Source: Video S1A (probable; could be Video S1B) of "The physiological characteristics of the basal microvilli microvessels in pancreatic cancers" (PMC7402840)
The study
The authors examine blood flow and nutrient trafficking in microvessels of pancreatic cancer, in mouse models and in patients. They focus on vessels with basal microvilli, which are projections on the outer (basal) surface of the endothelium.

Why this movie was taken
It is one of a pair of clinical recordings, one of healthy human pancreas and one of human pancreatic cancer, made in patients by probe-based confocal laser endoscopy (Cellvizio). File order suggests this is the healthy pancreas, but this is unsure. The grey signal is fluorescein, which shows the flow; bright means more dye. There is one circular field of view, with no genetic marker or separate colour channels. The printed clock runs from about 10:55:48.98 to 10:55:57.35 UTC, about 8.4 s; many frames in the file are repeats. Scale bar 20 µm. No label identifies individual structures.

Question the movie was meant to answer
What do the microvessels and the fluorescein signal in and around them look like in this tissue, and how does the fluorescein move over time?

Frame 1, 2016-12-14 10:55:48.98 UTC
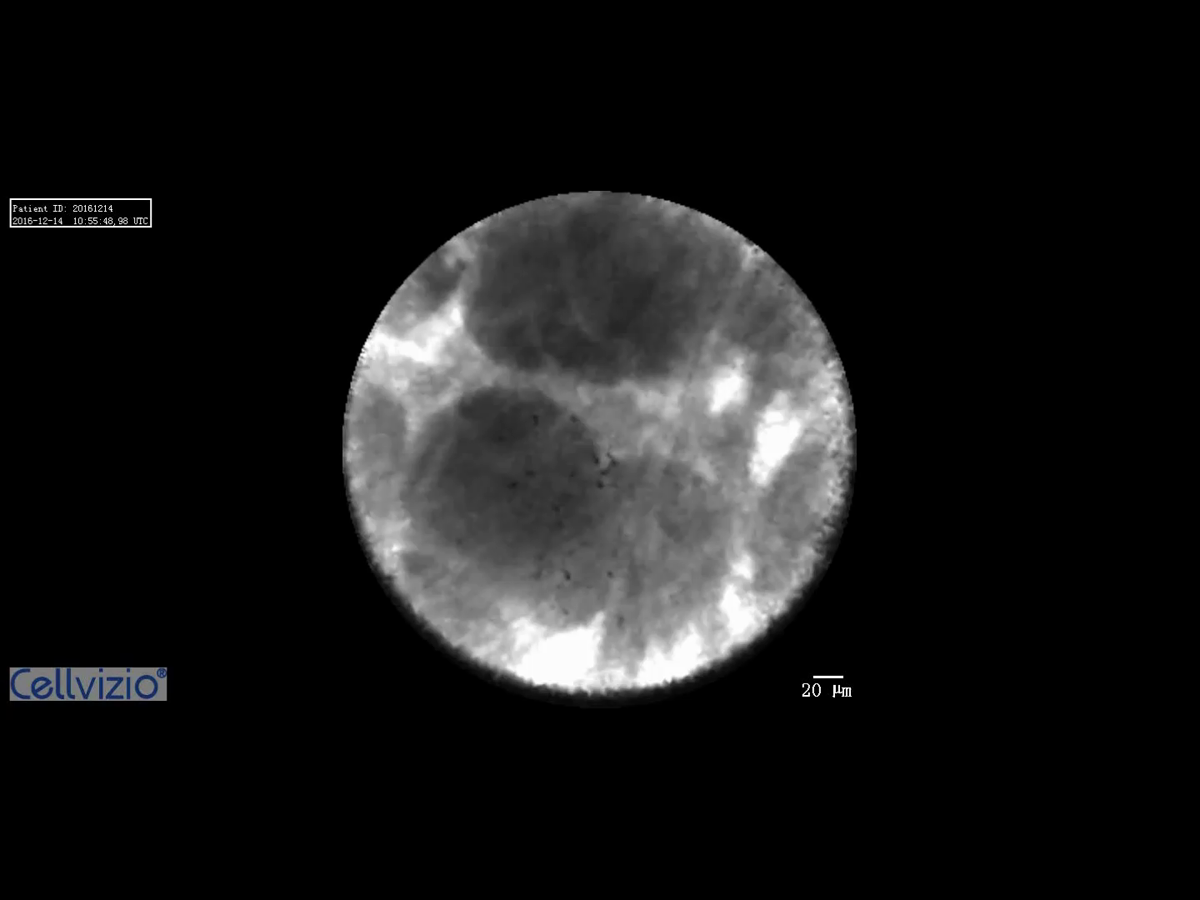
This is living human pancreas, probably healthy, though the file does not confirm that. In exocrine pancreas, acinar cells form rounded clusters that secrete digestive enzymes into ducts, while capillaries run through the connective tissue around them, delivering oxygen and nutrients. Fluorescein is a small dye, partly bound to albumin in plasma. In other work it crosses the permeable, often fenestrated pancreatic capillaries readily, so its signal reports both blood plasma and the interstitial fluid it leaks into. The recording asks where the vessels run and how dye moves through and out of them, for comparison with tumour, where basal microvilli on the endothelium might alter that exchange.

The dye has already arrived, so its first passage is not captured. Two large, rounded compartments, each well over 100 µm across, largely exclude it. They are probably groups of acini, being too large for single acini, although an islet or fat is possible. Dye fills the septum between them and collects most intensely in patches along their margins and in two elongated spots beside the septum. These could be vessel segments cut obliquely or pooled interstitial dye; no continuous vessel wall or blood cell file distinguishes them. One frame cannot show flow.

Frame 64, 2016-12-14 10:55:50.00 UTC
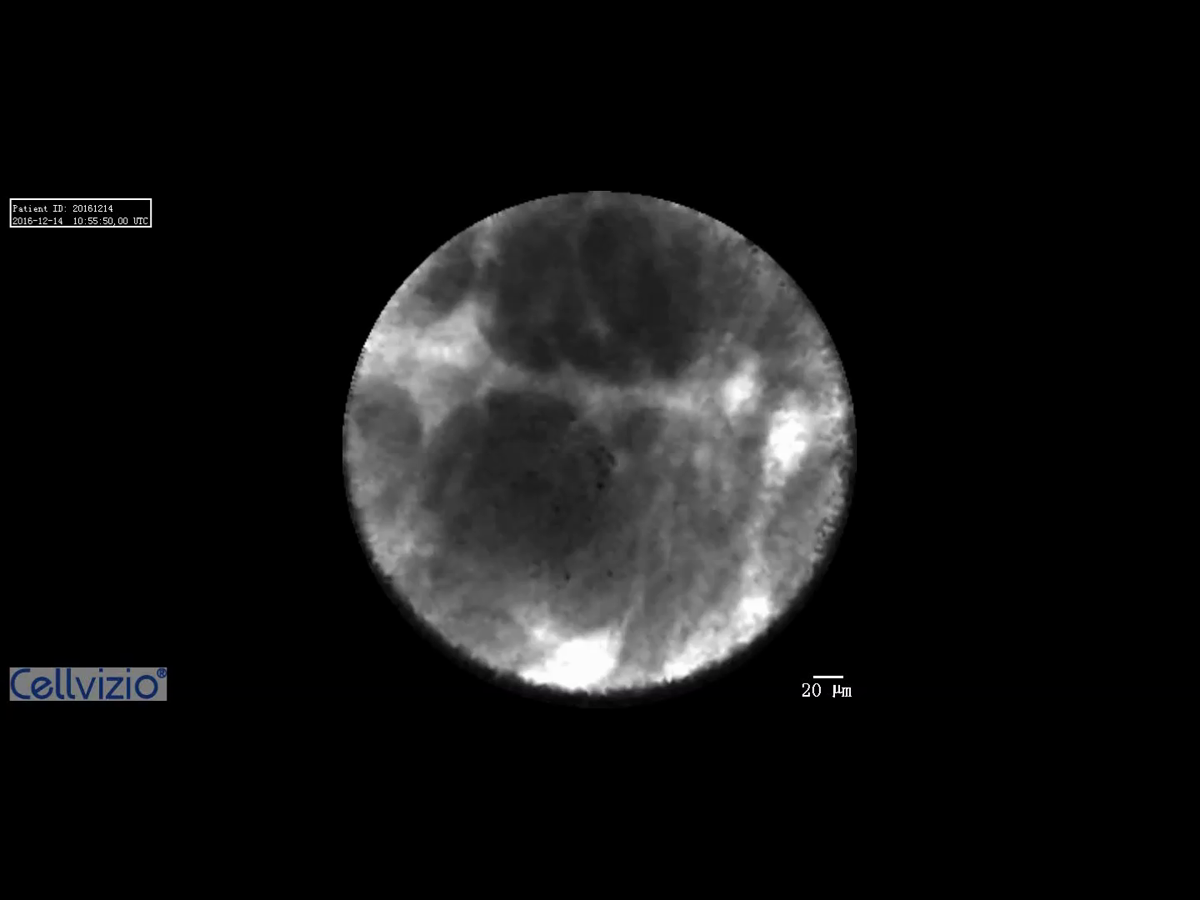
The pancreas slides under the probe during this second, and nothing here can be read as blood flow. The septum's dye-filled corner, the two elongated bright spots and the edge of the upper compartment all move the same way by roughly 10 µm, while small dark specks stay put, so those belong to the probe. Breathing, heartbeat or the operator's hand could drive this.

The tissue also seems to shift in depth or tilt. From about 49.7 s, a rounded dye-poor body roughly 25–30 µm across emerges in the septum, too quickly for growth or dye clearance. The upper compartment now shows a clearer thin dye-bearing line dividing it into lobes. That strengthens the idea of grouped acini with interstitium or a capillary between them, though fat lobules remain possible. Fine streaks crossing the lower compartment could be collagen or narrow capillaries; no blood cells are seen moving along them.

The view as a whole loses nearly a fifth of its signal, steadily and without a front. Lobules fade as well as septum, the lobules proportionally more, so less out-of-focus light in the new plane, photobleaching or display scaling fits better than dye draining from the interstitium.

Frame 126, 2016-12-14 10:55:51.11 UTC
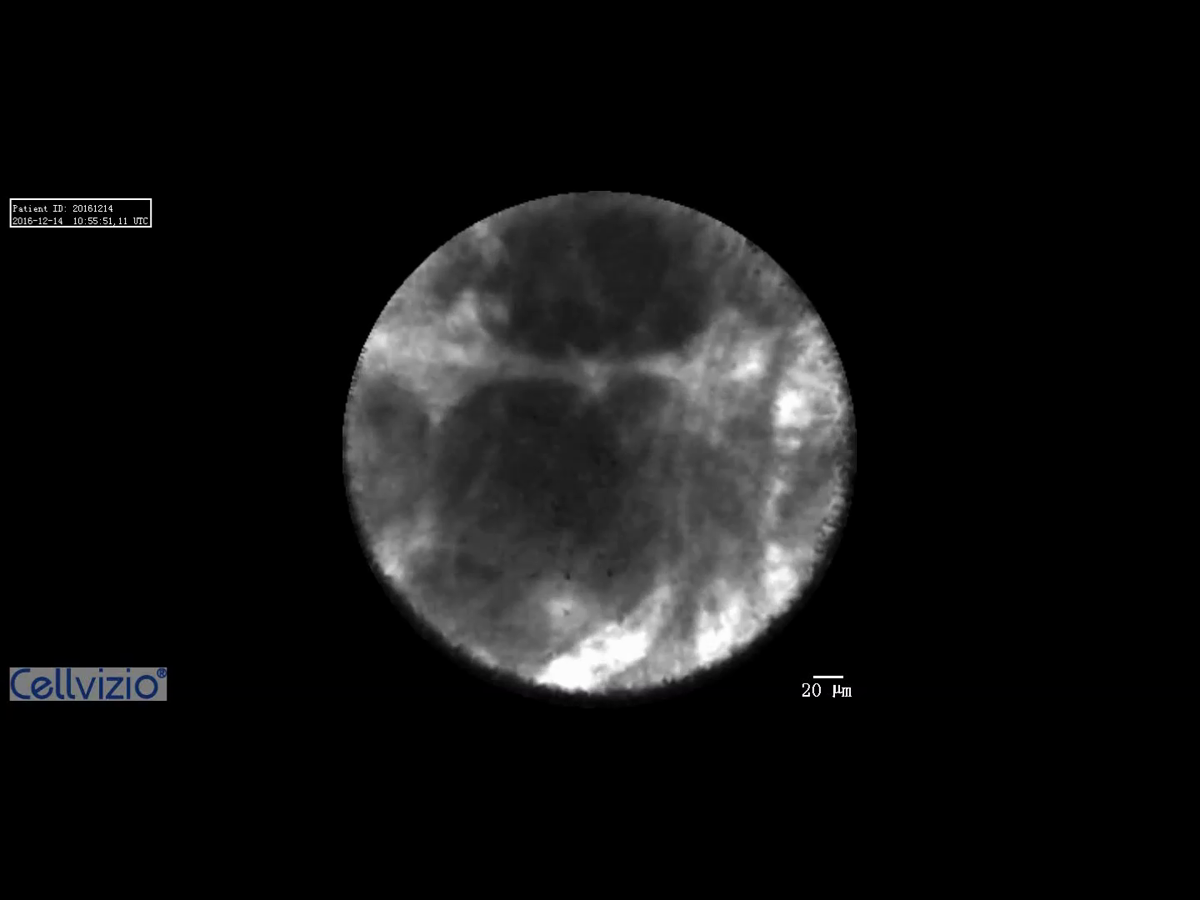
The pancreas holds nearly still for about 0.7 s, then is pushed again between about 50.7 and 51.1 s, so the change is mechanical, not a wave of dye. The upper compartment's lower edge moves by roughly 15–20 µm, while the septum's opposite corner barely moves. The soft tissue is therefore being tilted or squeezed as well as shifted, possibly by heartbeat or breathing.

The new plane shows the dye-poor body I placed in the septum as a lobe of the lower compartment, marked off by a wedge of dye in a cleft. Lobes with dye-bearing clefts fit acinar groups invested by interstitium, but do not exclude fat. The upper compartment's dividing line fades as the plane changes.

A beaded, dye-rich line, about capillary width in places, links the elongated spot to the marginal patches. It is a plausible microvessel, but its beads do not visibly travel along it, so perfusion remains unproven.

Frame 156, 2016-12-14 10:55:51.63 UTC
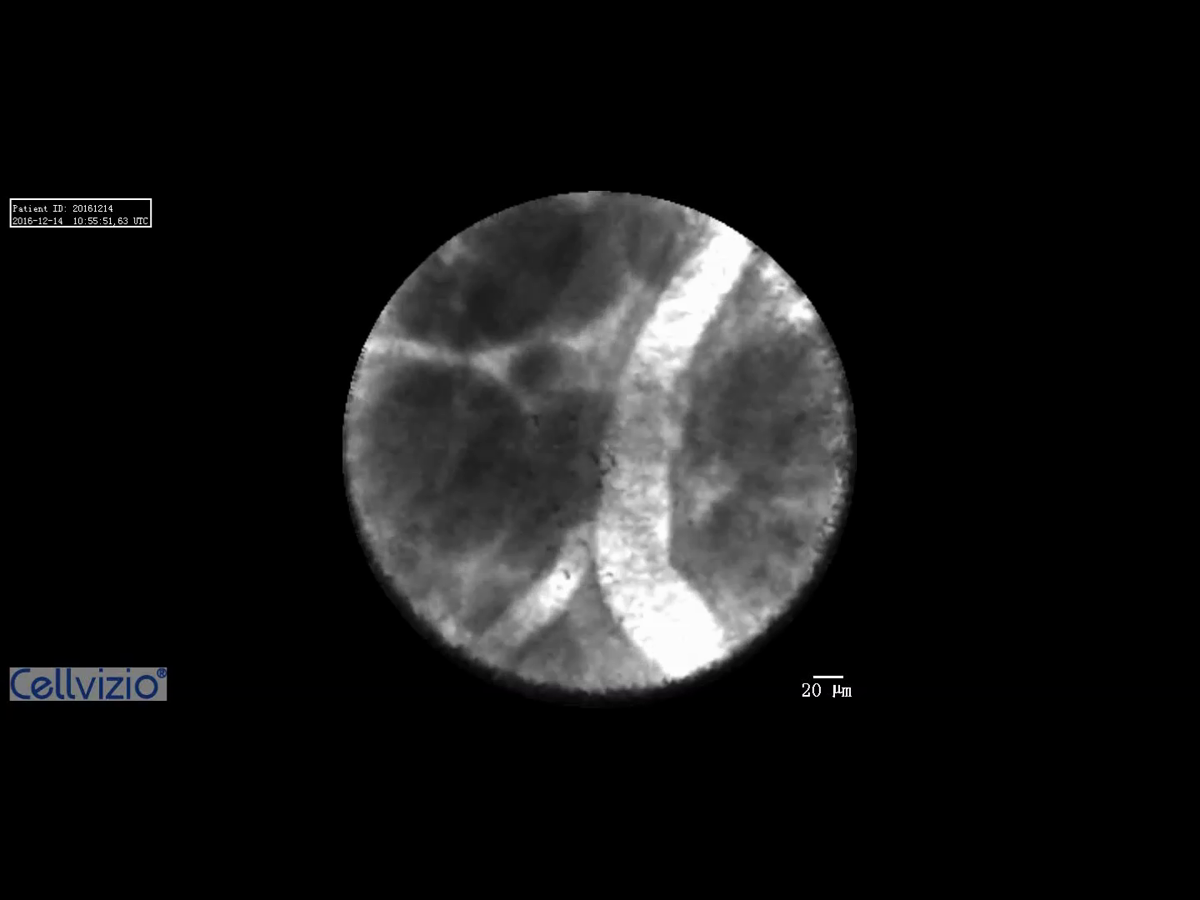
A blood vessel about 45 µm wide now runs between the lobules, far too broad for a capillary and so probably a venule or arteriole. Fluorescein fills it more strongly than the surrounding interstitium. A branch about 20 µm wide lies close beside it and appears to converge on it.

The tissue first slides roughly 50 µm. The vessel then appears along its visible length between 51.54 and 51.63 s, with no dye front, while neighbouring lobules barely shift sideways. It now covers the edge of a lobule, so a depth change is likeliest, though a vessel squeezed by the probe could also have refilled. The elongated dye patches seen just before line up with the branch and trunk, favouring vessel segments over pooled leak.

The grainy lumen may contain red cells, but this one view shows neither flow nor its direction. One correction: the 30 µm body now stands apart, ringed by dye, so it is probably a separate acinus or fat cell.

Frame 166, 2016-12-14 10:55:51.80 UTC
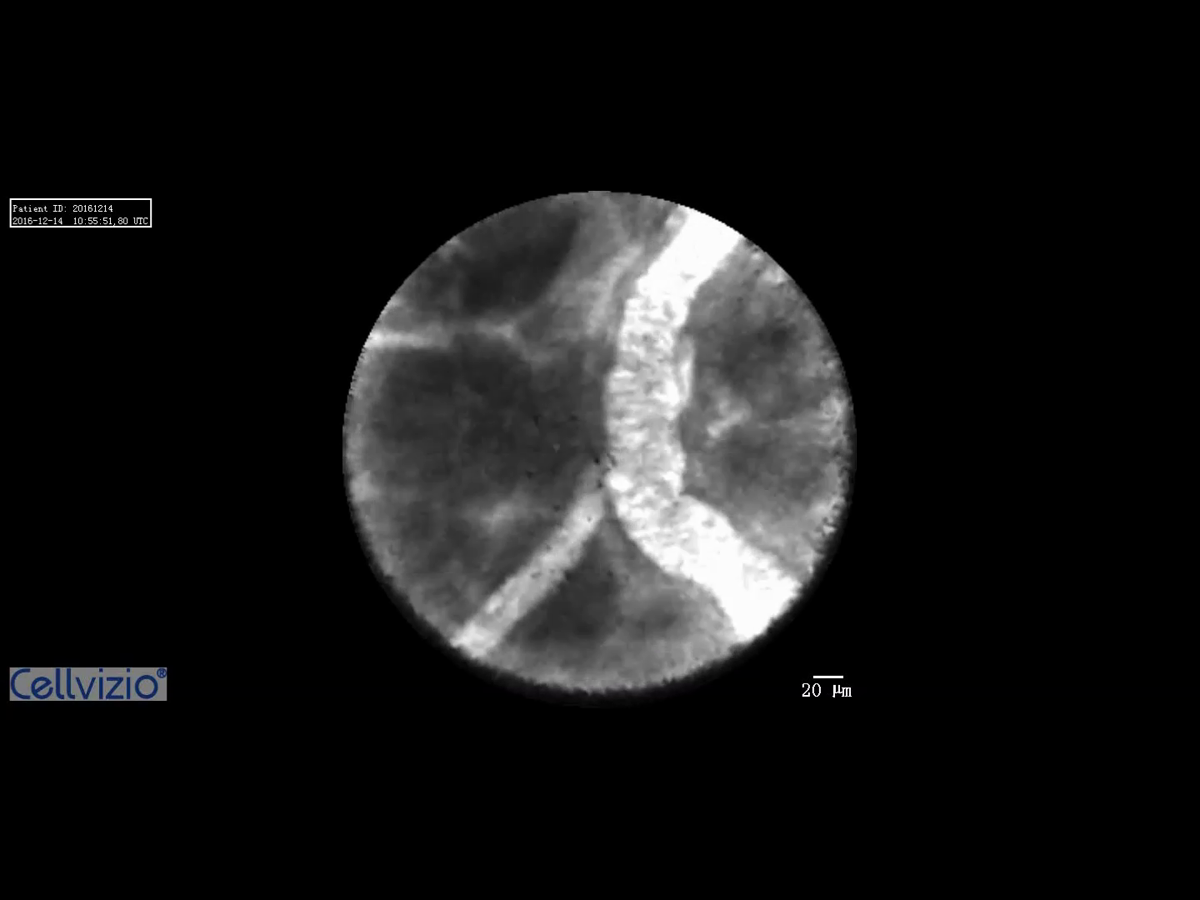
The vessel is probably carrying blood. Its lumen now shows a coarse texture of dye-poor grains and short cross-streaks, likely red cells displacing labelled plasma. This pattern is replaced in each new view, about 0.08 s apart, while the walls stay sharp and the texture of neighbouring tissue can still be followed. Fast cells are smeared by the line-by-line scan, which would explain the streaks. Individual cells cannot be matched between views, so speed and direction stay unknown, and tissue motion adds some of the change.

The tissue is also sliding unevenly: the trunk's bend moves roughly 45 µm along the vessel, while the septum across the lobule shifts by about 10–20 µm, least at the end farthest from the trunk. The dim mid-trunk segment fills in as the 30 µm body fades, fitting a deeper or tilted plane better than arriving dye.

The side vessel is now traceable right up to the trunk, but a thin dark seam still separates them, so a true junction is unproven. A narrow dye-filled strip beside the opposite wall may be a small accompanying vessel.

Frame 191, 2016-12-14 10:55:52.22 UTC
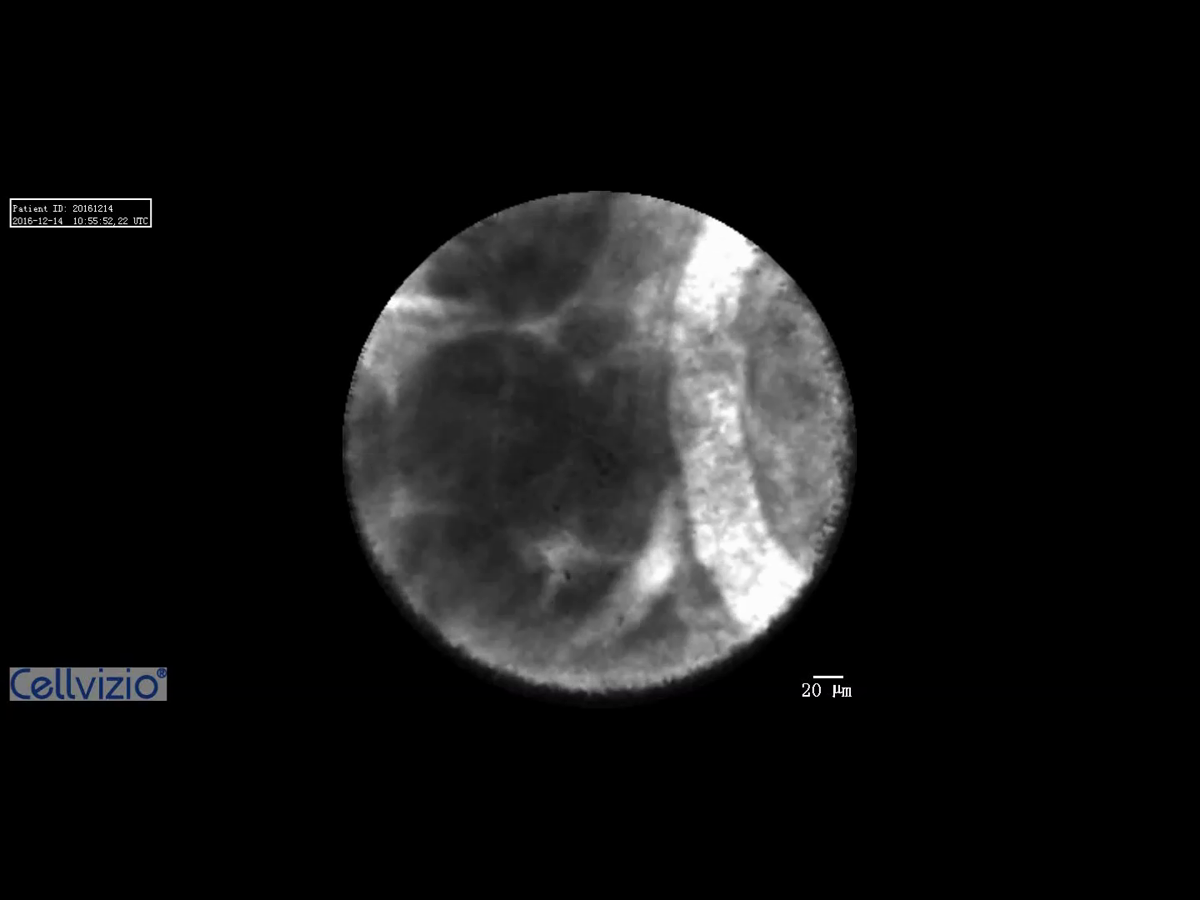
The pancreas keeps sliding, then abruptly changes depth or tilt, so the vessels change appearance without any sign that blood supply has changed. The trunk drifts about 40–50 µm sideways over the interval, and the septal junction and tissue inside the large lobule move roughly 20–45 µm the same way, so much of this is shared sliding. Between 52.05 and 52.14 s the trunk's sharp bend gives way to a gentler curve and its upper middle portion dims. It keeps nearly its full width, which argues against collapse, and dye stays strong at both ends, which argues against washout.

The side vessel now weakens my suggestion that it converges on the trunk. Before the jump its dimmer end extends alongside, perhaps beneath, the trunk. Afterwards a short bright segment tapers beside it, still separated by a dark seam. The two may be paired vessels, possibly arteriole and venule, though a junction out of plane remains possible.

The lumen needs more caution than before. Until about 52.05 s part of its coarse pattern travels with the wall from view to view, so some grain probably belongs to the wall, tissue lying over it, or slow or adherent cells. The rest still changes, consistent with moving red cells, and the loss of cross-streaks cannot be read as slower flow. No spreading leak is evident; the small dye-poor body and a branched interstitial patch probably entered the new plane.

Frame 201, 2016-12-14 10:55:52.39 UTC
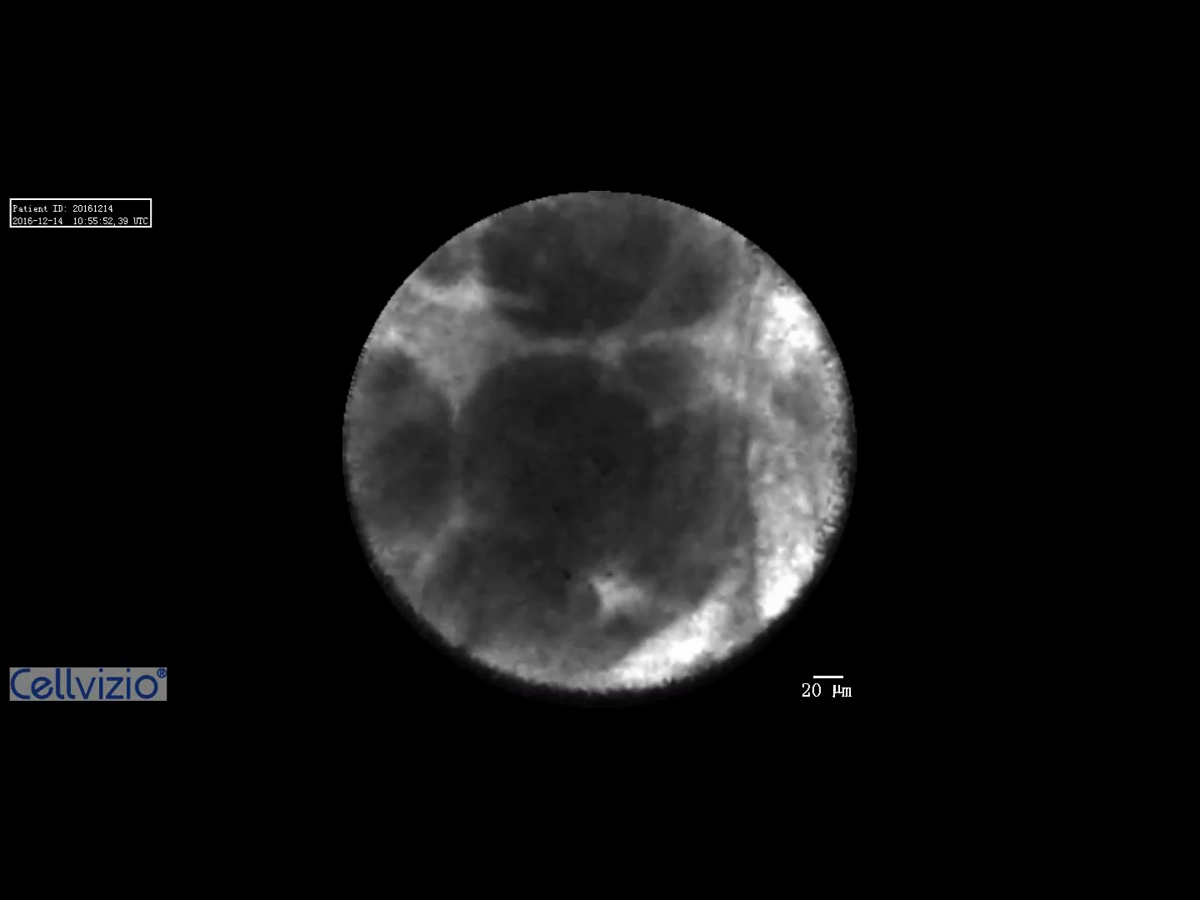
The pancreas is still being carried under the probe, now more as one block. The trunk's near wall, the branched interstitial patch and the septal junction all move about 40–50 µm in 0.17 s, fitting a heartbeat, breath or hand movement better than any vessel response.

The trunk also slips partly out of the optical plane. By 52.31 s its upper middle is interrupted by dimmer tissue and its far wall blurs, while the segments on either side stay dye-rich. Patchy signal beyond that wall resembles leakage, but small-dye diffusion would cover only several micrometres in 0.09 s, so a tilted plane is likelier. Fine parallel lines now run along the trunk's upper edge, probably collagen or vessel-wall layers.

The side vessel brightens, probably because more of its lumen is in focus, and remains separate from the trunk. Another pair of rounded, dye-poor bodies enters, divided from the large lobule by a thin septum that widens into interstitium where lobules meet. Flow cannot be separated from this motion.

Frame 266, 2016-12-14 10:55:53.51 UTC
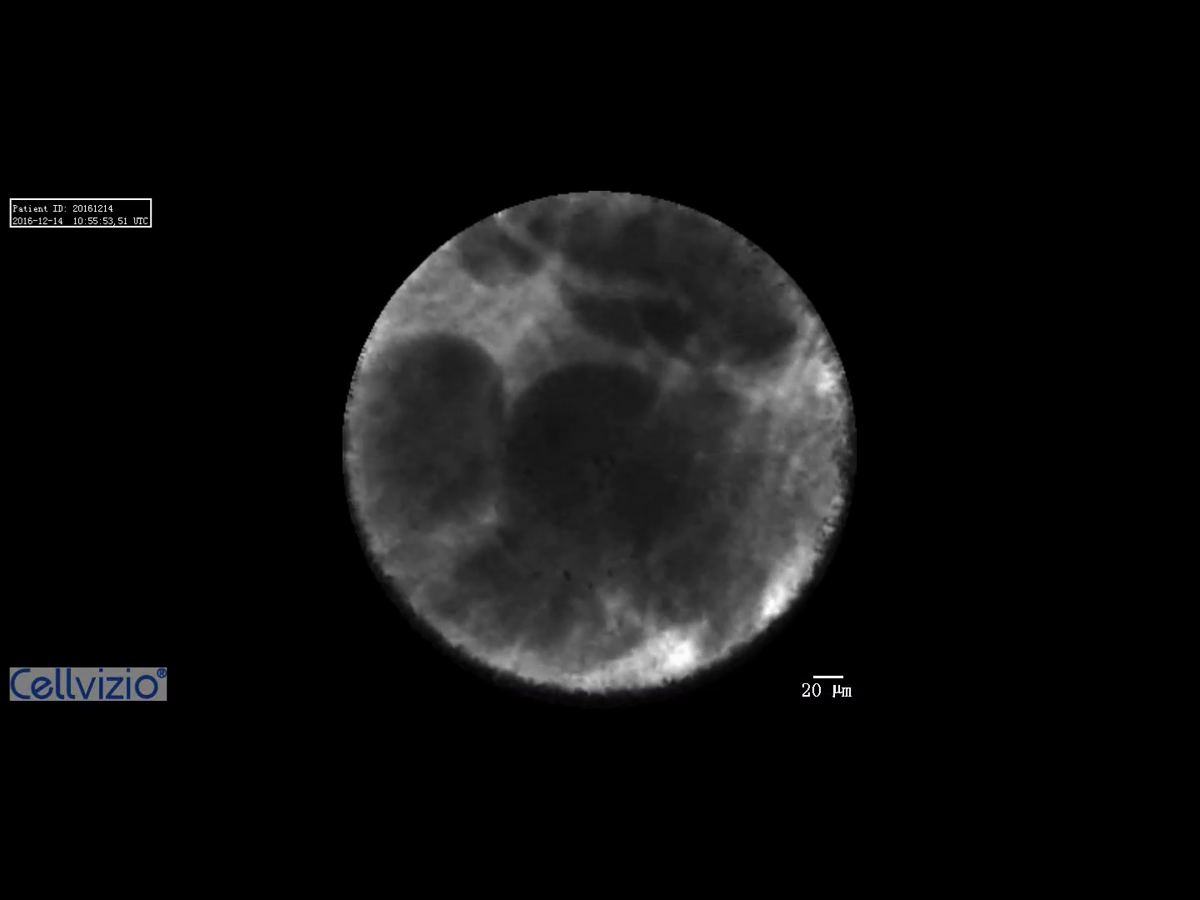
The pancreas finishes sliding by about 52.9 s and then nearly settles, giving about 0.6 s in which dye handling can be judged with less motion. Over that pause the interstitium stays evenly dye-filled and the lobules stay dye-poor, with no advancing front or filling of lobules. Dye exchange therefore changes little on this timescale, though slow leakage could go undetected.

The earlier slide carries the large lobule about 30 µm toward the trunk's side, taking much of the trunk out of view. Its sharp near wall gives way to a diffuse band with fine parallel streaks, probably perivascular collagen at a new depth; leakage would not explain the lost wall. The side vessel stays dye-rich but shows less of its length.

The paired bodies I noted last time now appear as one smooth oval lobule, roughly 90 by 120 µm. The upper lobule opens along a dye-bearing cleft continuous with the septal junction, supporting interstitium between grouped acini, though fat lobules remain possible.

